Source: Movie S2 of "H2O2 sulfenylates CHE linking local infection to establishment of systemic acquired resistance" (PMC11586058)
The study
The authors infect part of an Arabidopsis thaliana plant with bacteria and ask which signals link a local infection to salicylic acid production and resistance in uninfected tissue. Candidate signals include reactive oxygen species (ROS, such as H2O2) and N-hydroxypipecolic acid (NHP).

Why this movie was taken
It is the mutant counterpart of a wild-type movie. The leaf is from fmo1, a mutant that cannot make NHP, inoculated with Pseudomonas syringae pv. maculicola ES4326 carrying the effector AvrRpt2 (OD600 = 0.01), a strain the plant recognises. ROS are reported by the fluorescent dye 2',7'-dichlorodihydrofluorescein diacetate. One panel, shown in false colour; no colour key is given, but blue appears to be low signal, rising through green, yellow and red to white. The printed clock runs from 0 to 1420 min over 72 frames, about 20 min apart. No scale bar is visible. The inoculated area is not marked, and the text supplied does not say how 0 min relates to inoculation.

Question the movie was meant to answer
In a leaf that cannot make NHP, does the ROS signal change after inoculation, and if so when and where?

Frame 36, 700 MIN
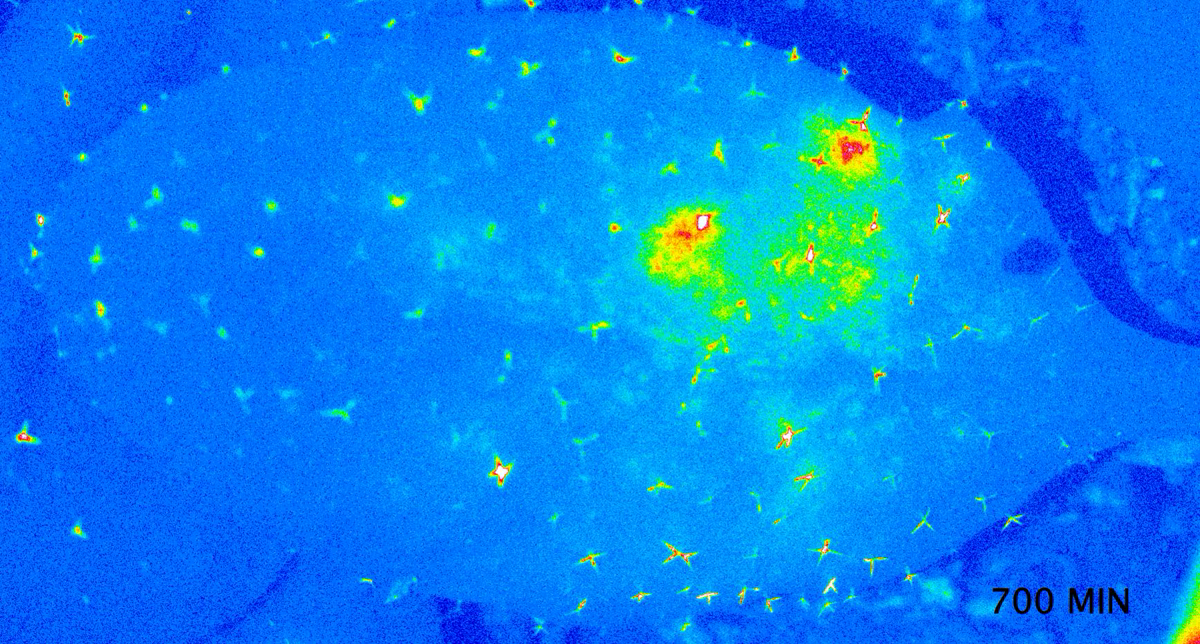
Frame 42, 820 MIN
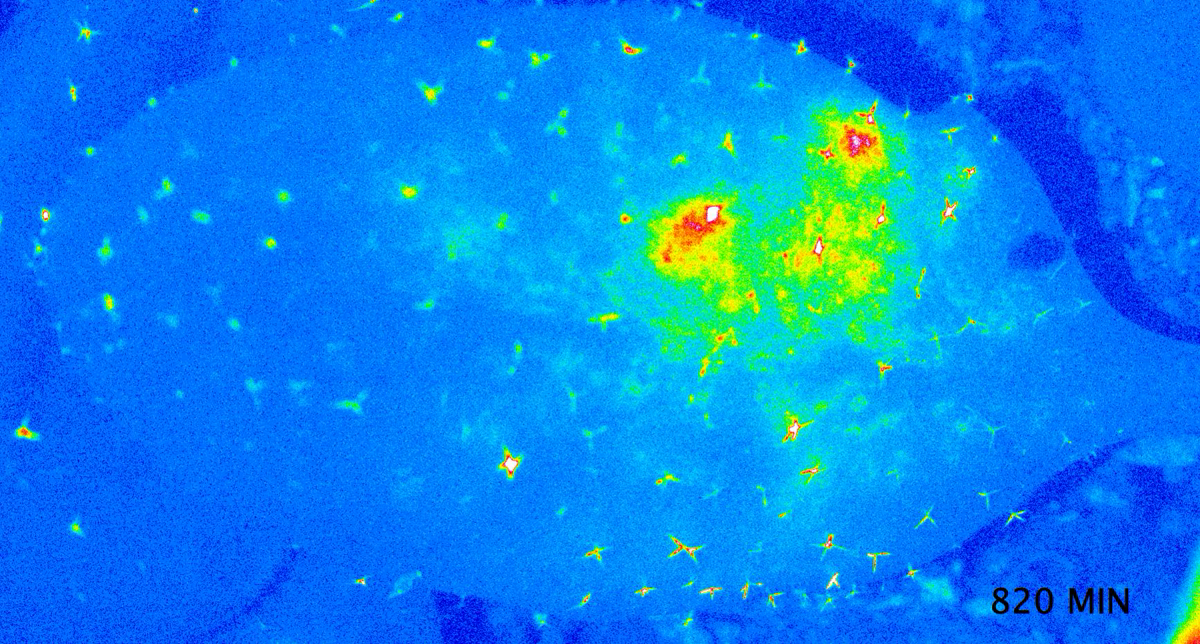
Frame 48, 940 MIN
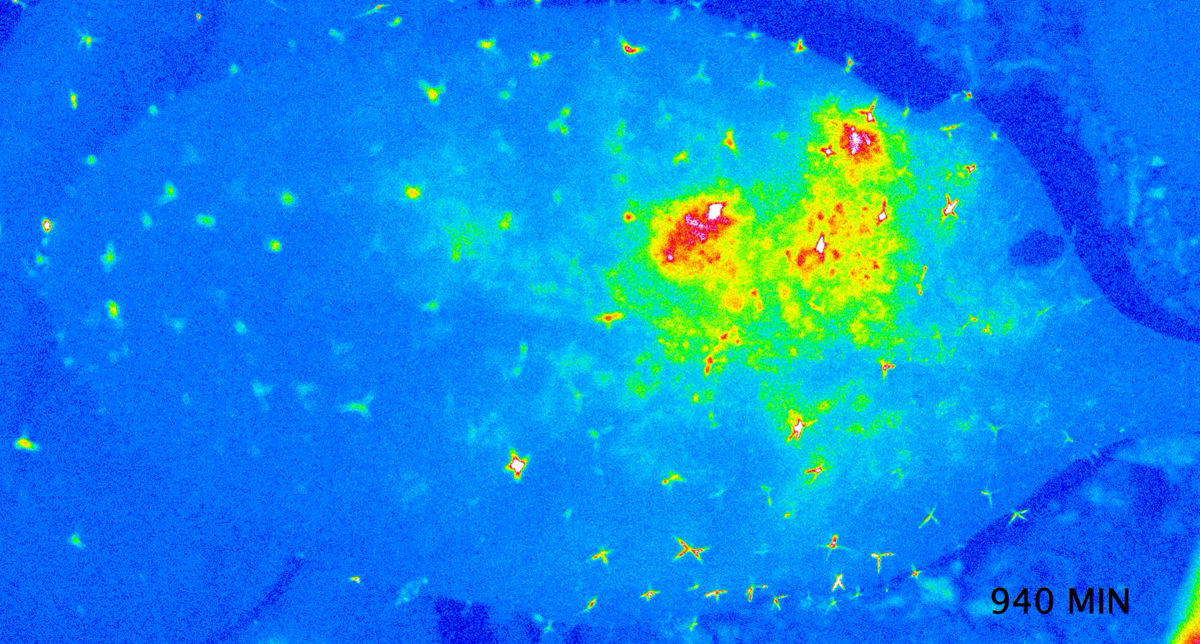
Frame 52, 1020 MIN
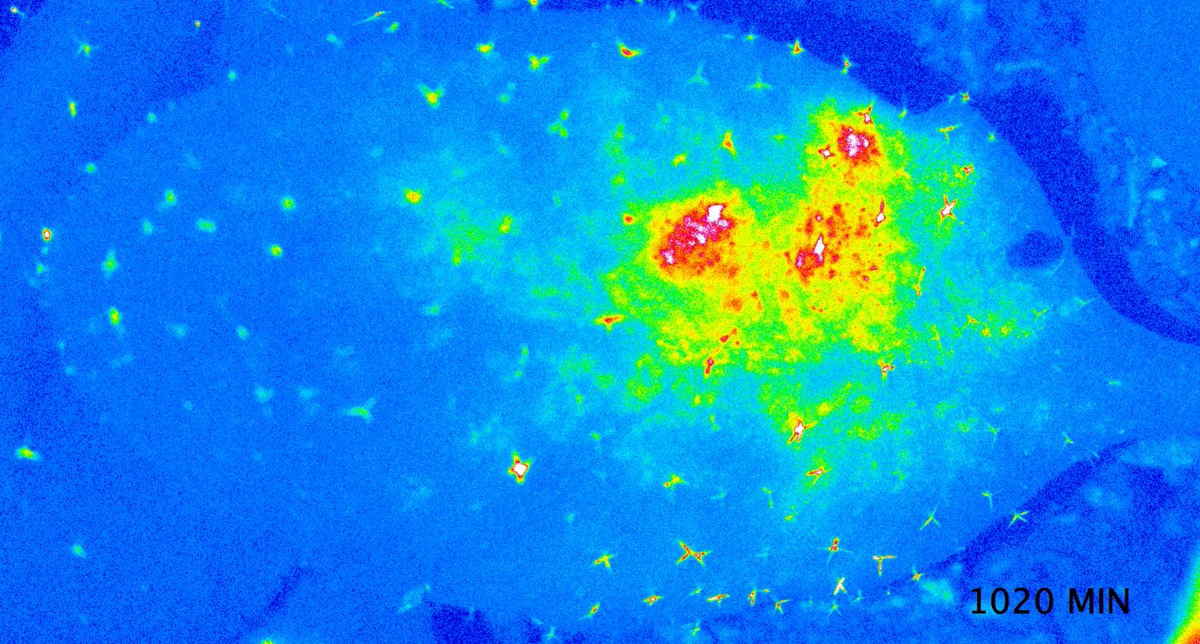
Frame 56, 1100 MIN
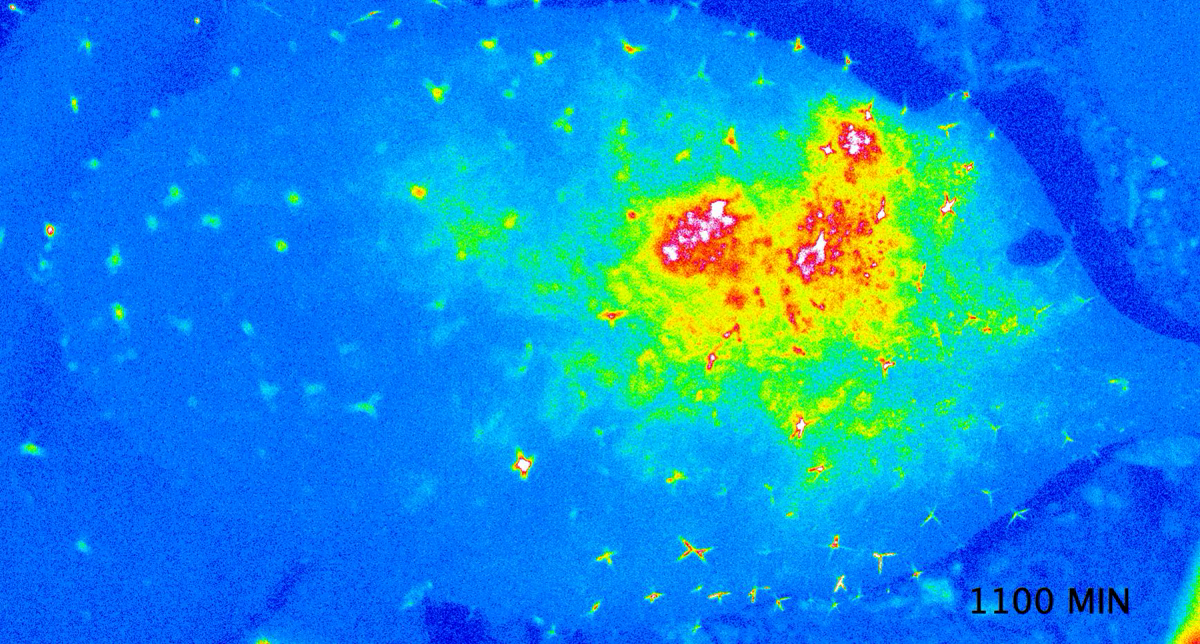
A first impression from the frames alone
A faint early footprint foreshadows the final responding area, so much of the apparent spread may be amplification in place. Seen: by about 680 to 820 min a weak, mottled rise already reaches close to where strong signal ends at 1420 min, including the tipward lobe, the far side of the midrib and the petiole-side point. Later frames mostly raise intensity inside this outline, and the petiole-side limit hardly moves after about 900 min. Inference: with a fixed colour scale, uniform amplification of a pre-set pattern looks like an advancing front. This fits a defined bacteria-exposed or primed domain better than a continuously travelling ROS signal, and it revises the notes' wording of regional expansion.

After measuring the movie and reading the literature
Faint early glow, then a steeper, mostly outward rise
In one infected leaf that cannot make the signal NHP, 88% of the tissue that ends up glowing for reactive oxygen already shows a very weak rise by 14 hours, but the steep rise comes later with distance over the inner zone and in the lower half, so the spread is only partly brightening in place.

The question was whether the apparent spread of reactive oxygen across this one fmo1 leaf is a travelling signal or the brightening of a pattern laid down early. The cause cannot be decided: bacteria are not imaged, there is no mock leaf, and there is one leaf. The timing can be measured, and it shows some of each.

The faint footprint is real. Of 1484 tissue blocks that end bright, 1072 are above noise at 700 min and 1306 at 820, against 45 of 697 blocks elsewhere. It is weak: most outer tissue is then at about 6-8% of its end value. It is not glare, since off-leaf soil stays flat. By 820 min it identifies the final area better than distance does (AUC 0.93 against 0.86), but not at 700 or 600. Part of the fine match is already in the baseline, probably dye or leaf texture; with that removed the correlation is 0.41 at 820 and near zero before the response.

Amplification in place does not describe the whole leaf. Among 904 blocks at least 40 px from the core, 711 are already above noise at 820 min but rise steeply only later. Median take-off is 540 min in the core, 800 beside it, 1060 and 1140 further out, and 1000 to 1200 across the lower half. With the core left out and end brightness controlled, distance still predicts take-off (partial rho 0.44 upper, 0.42 lower). Against this, the outer upper zone shows no outward delay (rho -0.06, 280 blocks), so there the reader's reading is fair, and one separable pattern explains 95.6% of the variance. A detached tipward island rises before the tissue behind it, so a single continuous front is excluded.

The best description is therefore a weak, patchy early rise followed by a steeper one that is delayed with distance only over the inner zone and lower half. Spread, relay or a lower bacterial dose could each give this.

The wild-type leaf repeats the early footprint in its marked half (477 of 779 blocks by 820 min), but its opposite half is flat then and rises later, partly along vein-like streaks. I do not claim a genotype difference: one leaf each, and the paper's bulk H2O2 is similar in fmo1 and wild type (fig. S7).

Fig. 4D labels the right half as inoculated; by its mark, the upper half here probably is, which would place the lower-half footprint in untreated tissue. The paper reports local then neighbouring-half ROS without mapping timing. Zoned responses around infections are known for hormone reporters. This is a modest refinement.

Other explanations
1. Pure in-place amplification of a preset domain everywhere (the reader's reading): about 15%. For: 1306/1484 blocks already up at 820 min; 95.6% separable; outer upper zone synchronous. Against: distance predicts own-normalised timing elsewhere. The reader's refuter (onset increasing with distance) is met for the inner zone and lower half, not for the outer upper zone; the other refuter (much final tissue flat at 820) is not met (178/1484 flat).
2. Graded bacterial exposure or leakage across the midrib, lower dose rising later: about 20% as the full cause; it can also underlie the description above. For: patchiness, detached island, synchronous outer zone. Against: half-leaf design. Untestable, as bacteria are not imaged.
3. Patchy dye or leaf texture: under 5% as sole cause, but contributes. H2DCFDA was infiltrated 6-8 h before and baseline texture correlates with the end map (0.48). Baseline-controlled correlation still grows from 0.19 to 0.42. No dye-only control movie.
4. Glare or compression: under 3%. Off-leaf soil changes by 0.003 or less, far tip by 0.0005 at 820 min, against 0.016 in the lower half; some off-leaf strips drift negative by up to 0.026 as the leaf moves.
5. One continuous front from a single source: under 5%; the tipward island precedes the gap and the outer upper zone shows no delay.

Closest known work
PMC11586058 (source; opened by passages) is nearest: same movie, local-then-neighbour ROS. Left as new: the weak early footprint and the timing by distance.
PMC13491305 (review; opened by passages): describes Betsuyaku 2018 and later work on concentric SA and JA reporter zones around infection, and PRIMER and bystander cells. Same: patterned responses beyond infected cells. Differs: gene reporters, not ROS, not fmo1.
PMC12830360 (opened by passages): JISS1::LUC systemic jasmonate signal, unaffected in fmo1. Same: NHP-independent spread. Differs: reporter, faster, whole plant.
PMC13240747 (commentary on SalicS1; opened by passages): SA surge ahead of the pathogen. Differs: SA, travelling wave.
Two-phase oxidative bursts in incompatible interactions are recalled from memory, not checked here.

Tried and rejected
A standard-deviation threshold was inflated by trichomes (41% footprint at 820 min); replaced by masking and MAD. A first trichome mask removed the mottled core; fixed in a check. Raw fine-pattern correlation (0.46 at 820) overstated foreshadowing, as baseline texture also correlates (0.48); replaced by controlled values. An outward wave over the whole leaf was my first reading; the outer-zone test (rho -0.06, n=280) rejected it there. S1 end-ratios are not used, as the leaf moves off the regions after about 1220 min. S7 is not used after about 1000 min. Growth relative to the current inner level was uninformative. An fmo1-versus-wild-type difference is not claimed: one leaf each, and bulk H2O2 is similar.

